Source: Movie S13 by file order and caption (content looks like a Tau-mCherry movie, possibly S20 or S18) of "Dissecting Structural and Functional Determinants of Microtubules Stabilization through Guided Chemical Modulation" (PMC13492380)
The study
The authors make paclitaxel derivatives that stabilize microtubules with different lattice structures, and test how motor proteins and the neuronal protein Tau interact with them.

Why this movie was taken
It belongs to a cell-free assay. Unlabelled microtubules from porcine brain tubulin (2% biotinylated) are fixed to a coverslip by antibodies, and purified Tau 441 fused to mCherry is flowed in and filmed by TIRF microscopy. Orange most likely reports Tau-mCherry; the microtubules themselves carry no dye. Single panel. Printed clock from 00:00:14 to 00:03:58 in the usable frames. Scale bar 5 µm.

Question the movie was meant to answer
How does the fluorescent protein associate with the stabilized microtubules over time, and how is its signal distributed along them?

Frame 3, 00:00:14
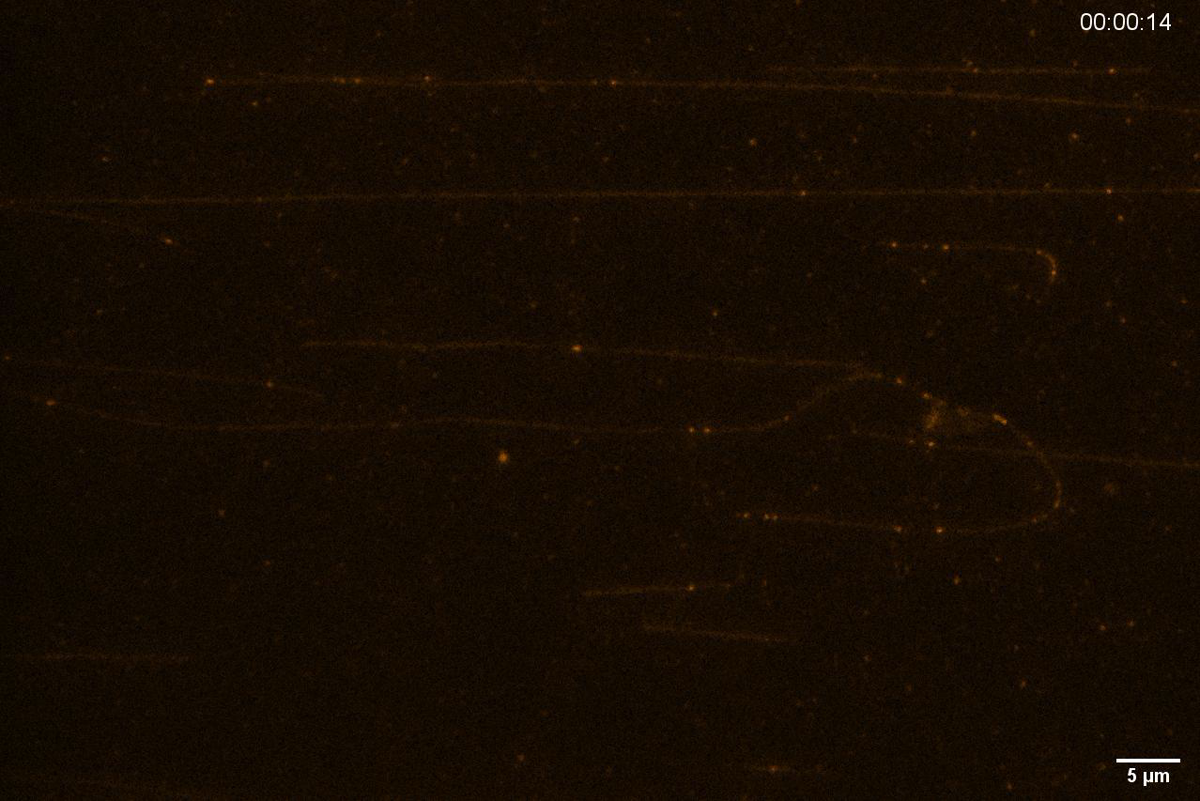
The system is Tau, a mostly disordered neuronal protein, meeting microtubules, the hollow tubes of αβ-tubulin it binds in axons. Tau's repeat region lies along the outer ridges of protofilaments, spanning neighbouring tubulins. In other reconstituted systems, Tau binds either diffusely or cooperatively; cooperative Tau forms cohesive, sharp-edged patches (envelopes) that compact the lattice and hinder kinesin-1 (PMC13619133). Taxanes generally expand the lattice, so this assay asks how a drug-set tubulin spacing affects Tau loading. No cell, motor or tubulin growth is involved; the stabilized polymers serve as fixed templates.

Tau reaches the microtubules between 7 and 14 s: nothing is visible before, and at 14 s it is bound but sparse. The microtubules carry no dye, so Tau-mCherry itself is what reveals them, as faint, nearly continuous threads with scattered brighter puncta. The threads suggest dispersed binding along the whole lattice; the puncta could be small Tau clusters, early patches or aggregates, since similar spots also sit on bare glass. Tau is denser on the sharply bent microtubule end and around the turn of the looped one. Bending strains the lattice, and Tau condensates have been reported to favour curvature, so this may be real preference, although overlapping filaments could contribute. The irregular clump beside the loop is probably aggregated tubulin or Tau.

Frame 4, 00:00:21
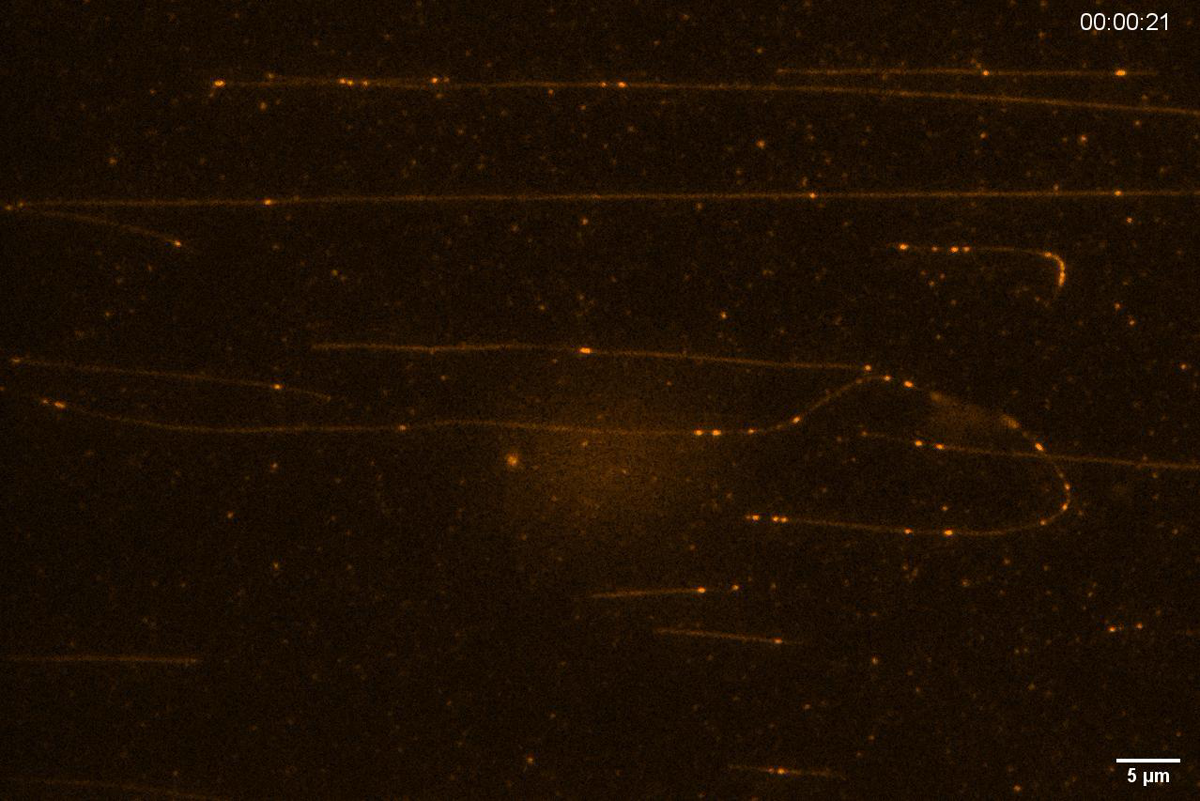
Tau is loading onto the microtubules unevenly, with discrete sites gaining much more than the lattice between them. Over 7 s the threads roughly double in signal, while puncta already present, such as the pair on the long microtubule leading into the loop, the one at the foot of the slope and the group at the loop's free end, brighten more strongly without moving along their microtubules. New puncta appear at the tip of the microtubule that meets the loop and on the straight run just before the slope. Fixed positions suggest stable, high-occupancy sites, perhaps lattice defects, local spacing differences or cooperative Tau clusters; diffusing single molecules would probably have shifted. Spots on the glass brighten too, so fresh Tau arriving, or sharper focus, may account for part of the rise.

Around the loop's turn, Tau now resolves into separate puncta, which weakens the idea of uniform enrichment by curvature, though the sharply bent end stays dense. The clump beside the loop has blurred, so it is probably loosely attached and shifting out of the TIRF layer. The broad haze is probably unfocused material in solution rather than bound Tau.

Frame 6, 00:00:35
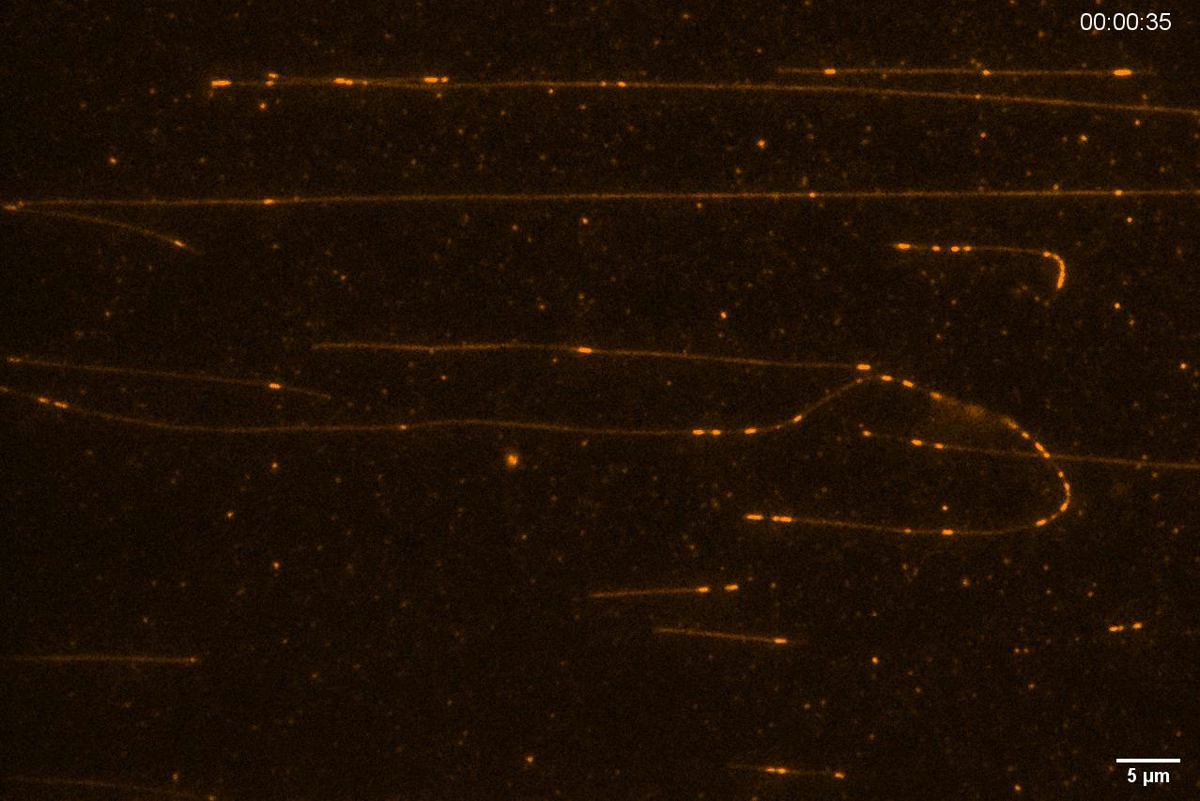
Tau is now spreading along the lattice from its fixed high-density sites, behaviour expected of cohesive envelopes. Over 14 s many puncta become short dashes aligned with their microtubule, as at the loop's free end, where the outermost one gains roughly half a micrometre and its neighbours begin to merge. The lattice between stays dim with sharp boundaries, so Tau is probably adding at patch edges, where contacts with bound Tau, and perhaps locally compacted tubulin, favour retention. Spots on bare glass mostly stay round, which argues against aggregates or focus as the cause.

New patches are also starting, including one on the uppermost short microtubule. The loop's turn gathers closely spaced patches and the sharply bent end fills in, reviving the idea that curvature favours patch initiation, whereas the long straight microtubule keeps only a few compact dots. Lattice condition therefore probably governs where patches start, though drug occupancy and defects cannot be separated here. The central haze has vanished while bound Tau rose, consistent with passing out-of-focus material.

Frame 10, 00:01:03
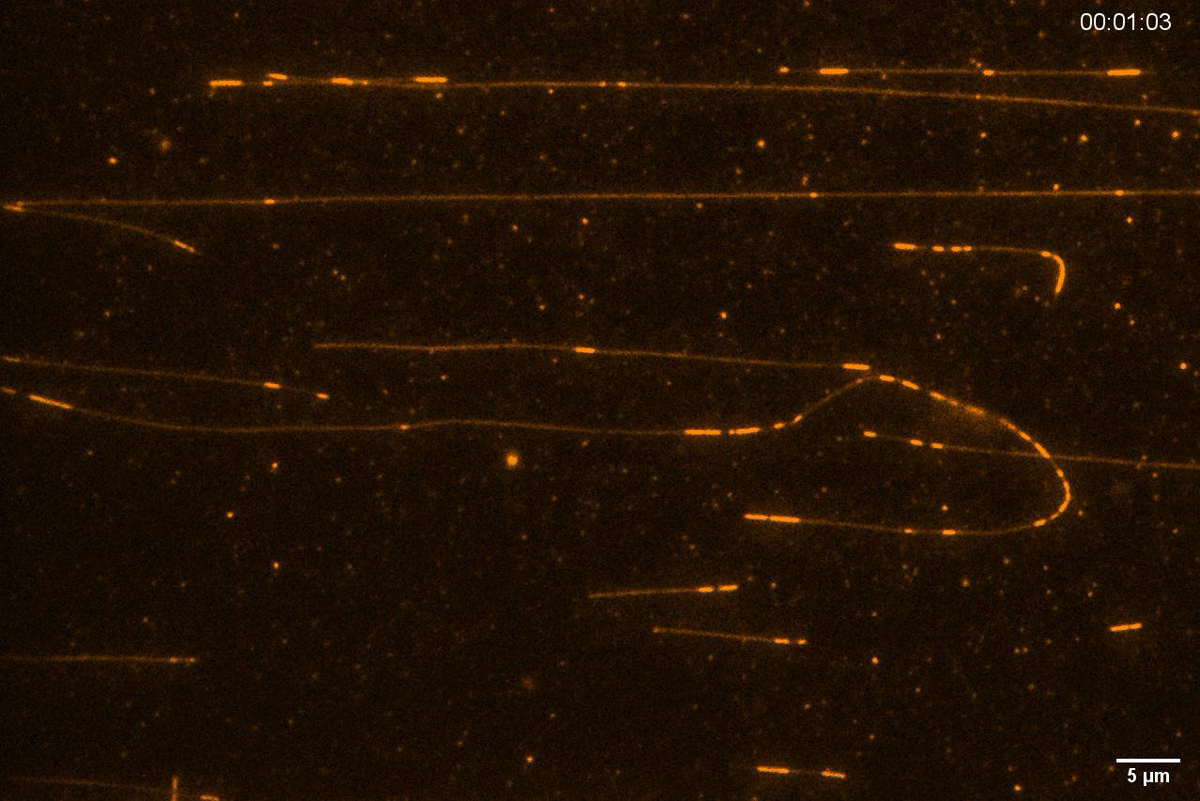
Tau's cooperative patches are now mainly lengthening and joining, rather than the whole lattice filling evenly. On the long microtubule leading into the loop, two patches extend until the gap between them closes, and the pairs on the loop's free end and on the small fragment nearly or fully fuse. The patch at the end of the microtubule meeting the loop roughly doubles to about 2 µm, growing only inward; its outer edge probably already sits at the tip. That is roughly 40 nm/s, among the fastest edges here, and a gradual advance that fits Tau being retained at patch edges.

New patches appear at or near several microtubule ends, where terminal lattice may start patches more easily. Yet the dots on the long straight microtubule and the inner dots of the crossing one barely extend, while the crossing one's tip patch doubles to about 1 µm. All share the same Tau bath, so local lattice or drug occupancy probably limits spreading. The loop's turn holds many short patches while longer ones form on straight stretches, so curvature may favour initiation more than elongation.

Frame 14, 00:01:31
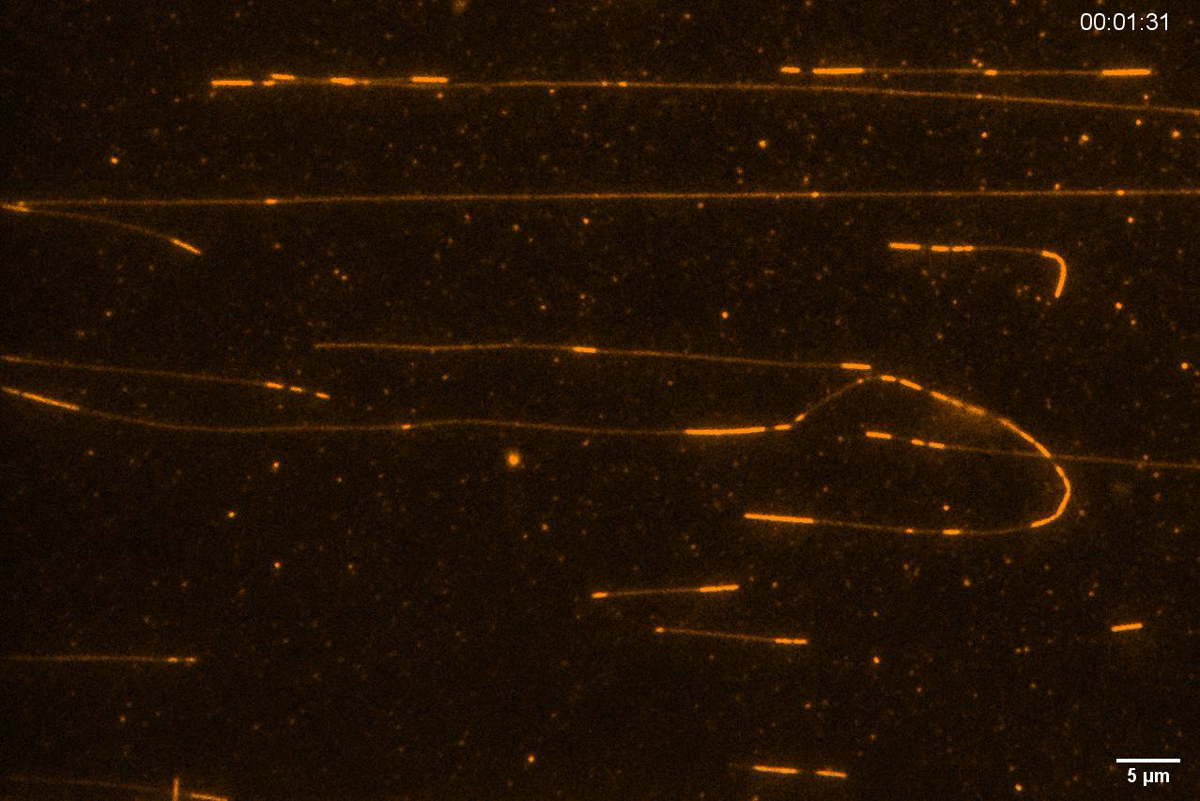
Tau's patches are now mostly closing gaps, and each edge advances at its own pace. On the microtubule leading into the loop, the patch fused by 1:03 meets its next neighbour by about 1:24. The loop's free-end patch fuses by 1:10, then its inner edge advances, covering about 1 µm in 28 s, and the tip patch of the crossing microtubule gains about as much, both close to 40 nm/s.

Patches around the loop's turn also join into long stretches, which weakens my idea that curvature favours initiation over elongation. On the uppermost short microtubule, one patch spreads both ways, but farther on one side, perhaps reflecting lattice polarity or local obstacles.

A few late patches start, including one at the free tip of a short microtubule below the loop. Meanwhile the patch at the end meeting the loop nearly stalls, and the long straight microtubule's dots barely change. A shared Tau bath evidently does not guarantee spreading; probably the lattice resists conversion there.

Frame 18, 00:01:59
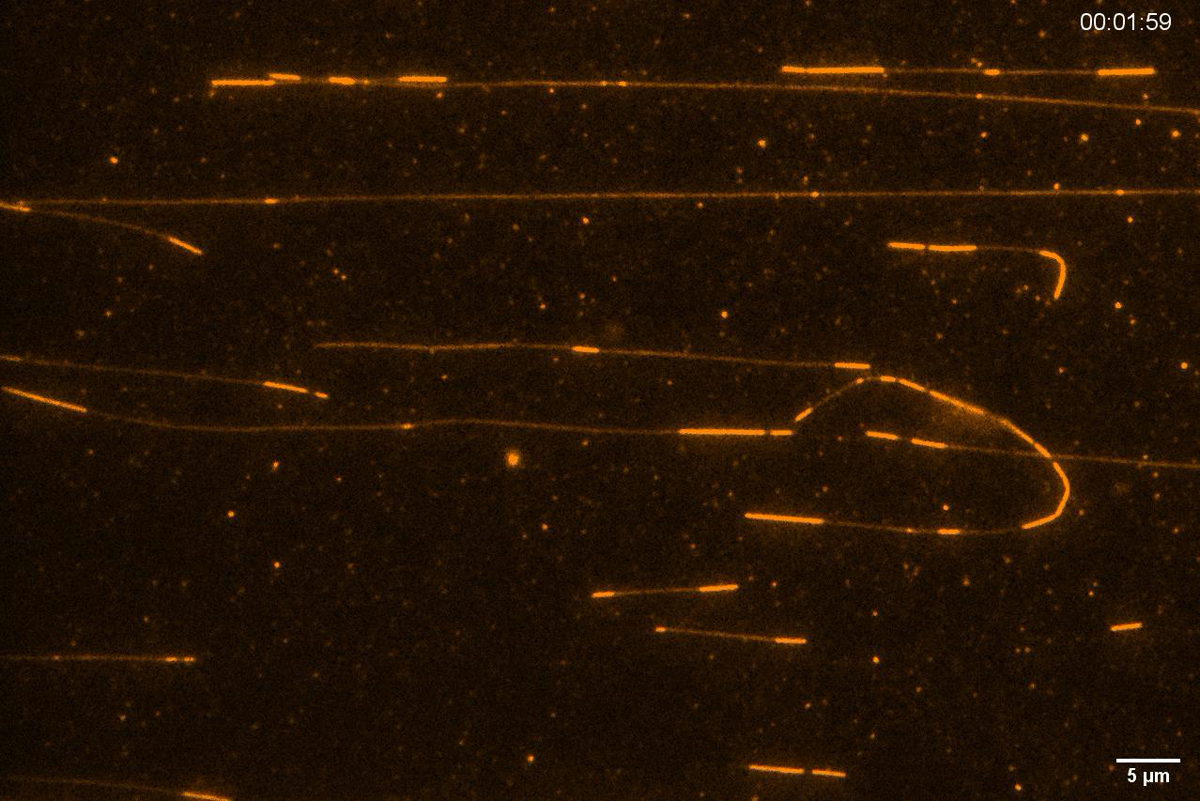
The looped microtubule appears to break while Tau patches keep spreading. Between 1:38 and 1:45, its kink separates just before the sloping stretch. The straight segment's end springs about half a micrometre away from the slope and relaxes into line, leaving a gap between two Tau-covered ends. A bend stores elastic energy, so a weak site there could snap. If Tau compacts the lattice, as envelopes do in other assays, shortening between surface anchors would add tension. Photodamage, a pre-existing defect, or two abutting filaments coming apart is equally possible. The patch on the slope, which barely grew in the first minute, lengthens from about 0.9 to 1.6 µm around the break. Relief of bending strain might ease its spreading, but its growth seems to pick up slightly before the gap opens.

Elsewhere, the remaining gaps close. Patches fuse on the uppermost short microtubule, at the long top microtubule's left end and on the straight arm of the bent one. On the uppermost microtubule, the fused patch's far edge also advances about 1.7 µm in 28 s, near 60 nm/s and faster than earlier edges, partly because it absorbs a small dot in its path. Neighbouring patches on the bent microtubule still leave a narrow gap, perhaps a resistant lattice stretch. The long straight microtubule's dots remain static.

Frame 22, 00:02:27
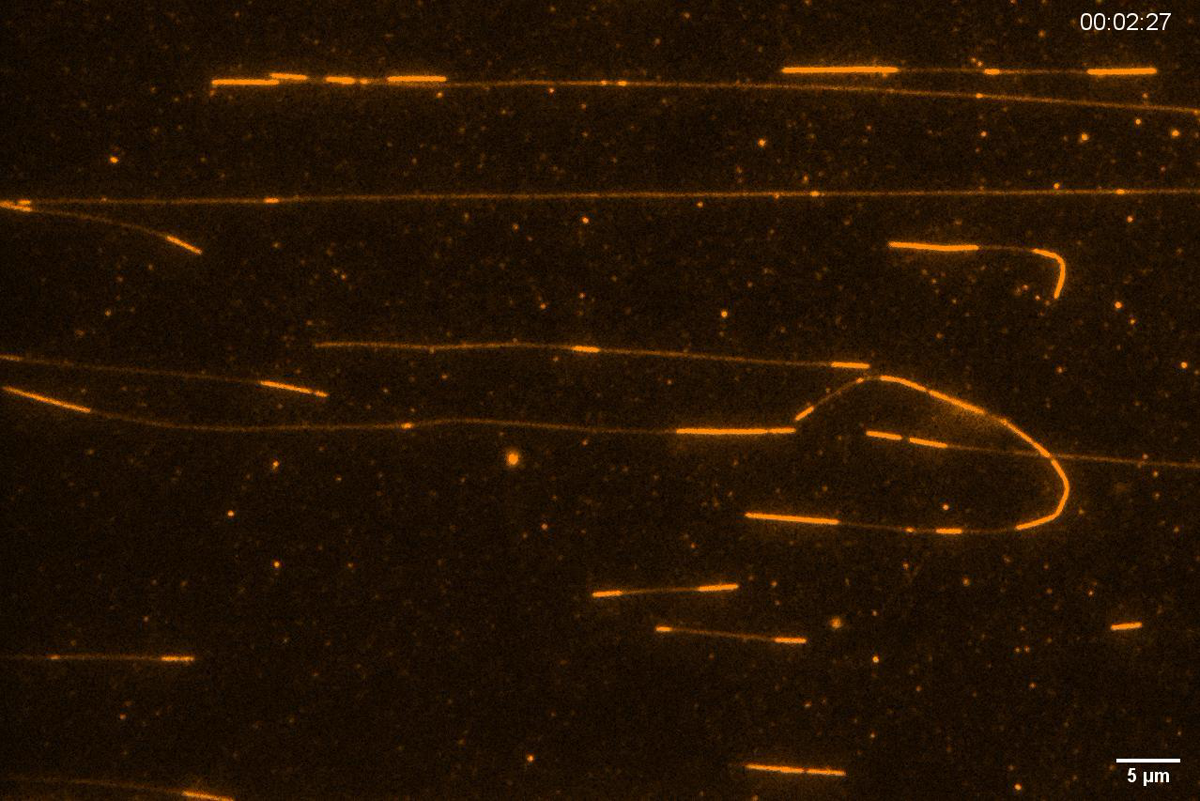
Tau's patches keep growing from their edges, at rates that differ locally although all edges share the same Tau. The patch at the loop's free end extends inward by about 1.2 µm in 28 s, again near 40 nm/s, while a small interior patch on the same arm hardly changes. On the uppermost short microtubule, both large patches also advance inward, about 1.1 and 0.7 µm. One of them began about 3 µm inside and only now reaches the tip, so long end patches need not have started at ends. The patch at the end meeting the loop gains only about 0.3 µm. A free end might let the lattice slip as it compacts, whereas anchored interior lattice would resist, but these differences make that only a guess.

Patches also fuse across the bent microtubule's gap by 2:13 and at the loop's crest, so the gap I called resistant was only slow to convert. The broken ends stay put without visibly shrinking, as expected of stabilized tubulin, and nearby patches almost join. The long straight microtubule's dots remain static.

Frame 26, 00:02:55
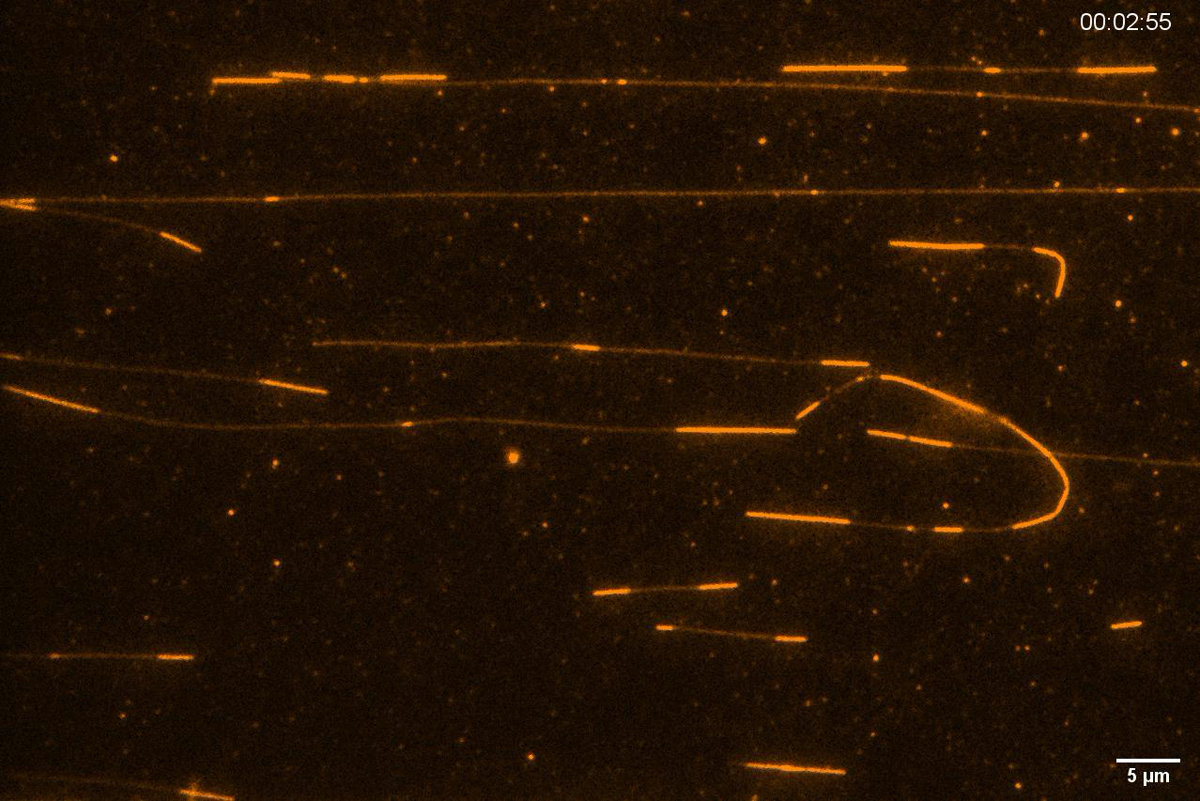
Tau's patches are still converting sparse lattice at their edges, and this interval partly supports the idea that patches at microtubule ends spread more easily. The end patch meeting the loop, which had gained only about 0.3 µm over the previous interval, lengthens inward by about 0.8 µm in 28 s. The loop's free-end patch advances by a similar amount, and the end patches on the uppermost short microtubule gain about 0.6 and 0.9 µm, while interior patches on the loop's lower arm and the long microtubules barely change.

The break complicates this. The patch on the sloping side's broken end lengthens by about 0.4 µm, but the one on the straight side only fills its internal gap by 2:41, and its inner edge stays put. A free end therefore does not guarantee spreading; local lattice state, drug occupancy or surface anchoring probably matters too. Any compaction of about a micrometre of lattice would shorten it too little to see here.

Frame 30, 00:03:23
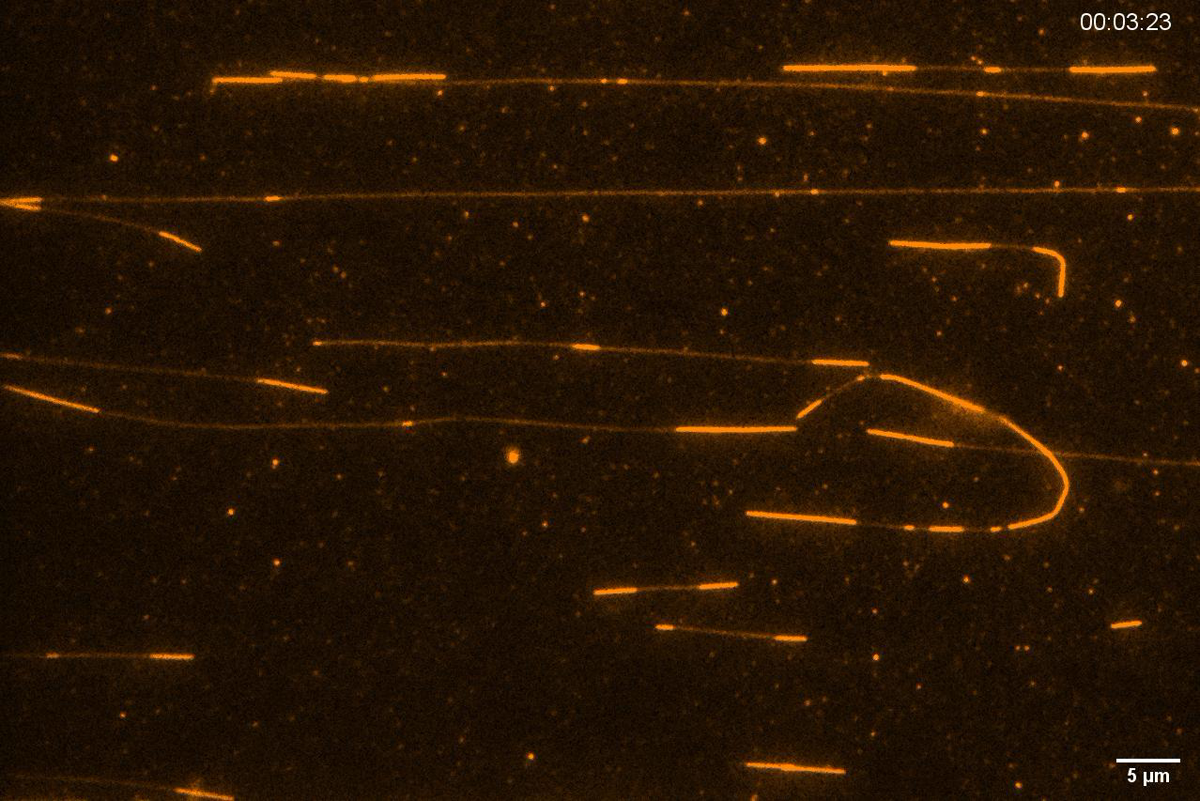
Tau's patches are still gaining at their edges, with no general slowing. The loop's free-end patch lengthens inward by only about 0.5 µm in 28 s, near 20 nm/s and about half its fastest pace. But the end patch meeting the loop keeps its previous pace at about 0.7 µm, and the straight arm of the bent microtubule, at about 0.5 µm, moves a little faster than before. The facing patches on the uppermost short microtubule gain about 0.7 and 0.6 µm. Tau bound sparsely between patches has not clearly dimmed, so these frames give no sign that free Tau is running down; local differences in how easily the lattice converts explain the mixed rates better.

Initiation continues too. By 3:02 a new patch starts on the loop's lower arm, ahead of the turn, and grows to about 0.9 µm, and another starts at the far end of the microtubule meeting the loop. Also by 3:02 the gap on the crossing microtubule closes. The straight-side broken end's patch and the long straight microtubule's dots stay put, so local lattice limits probably persist as well.

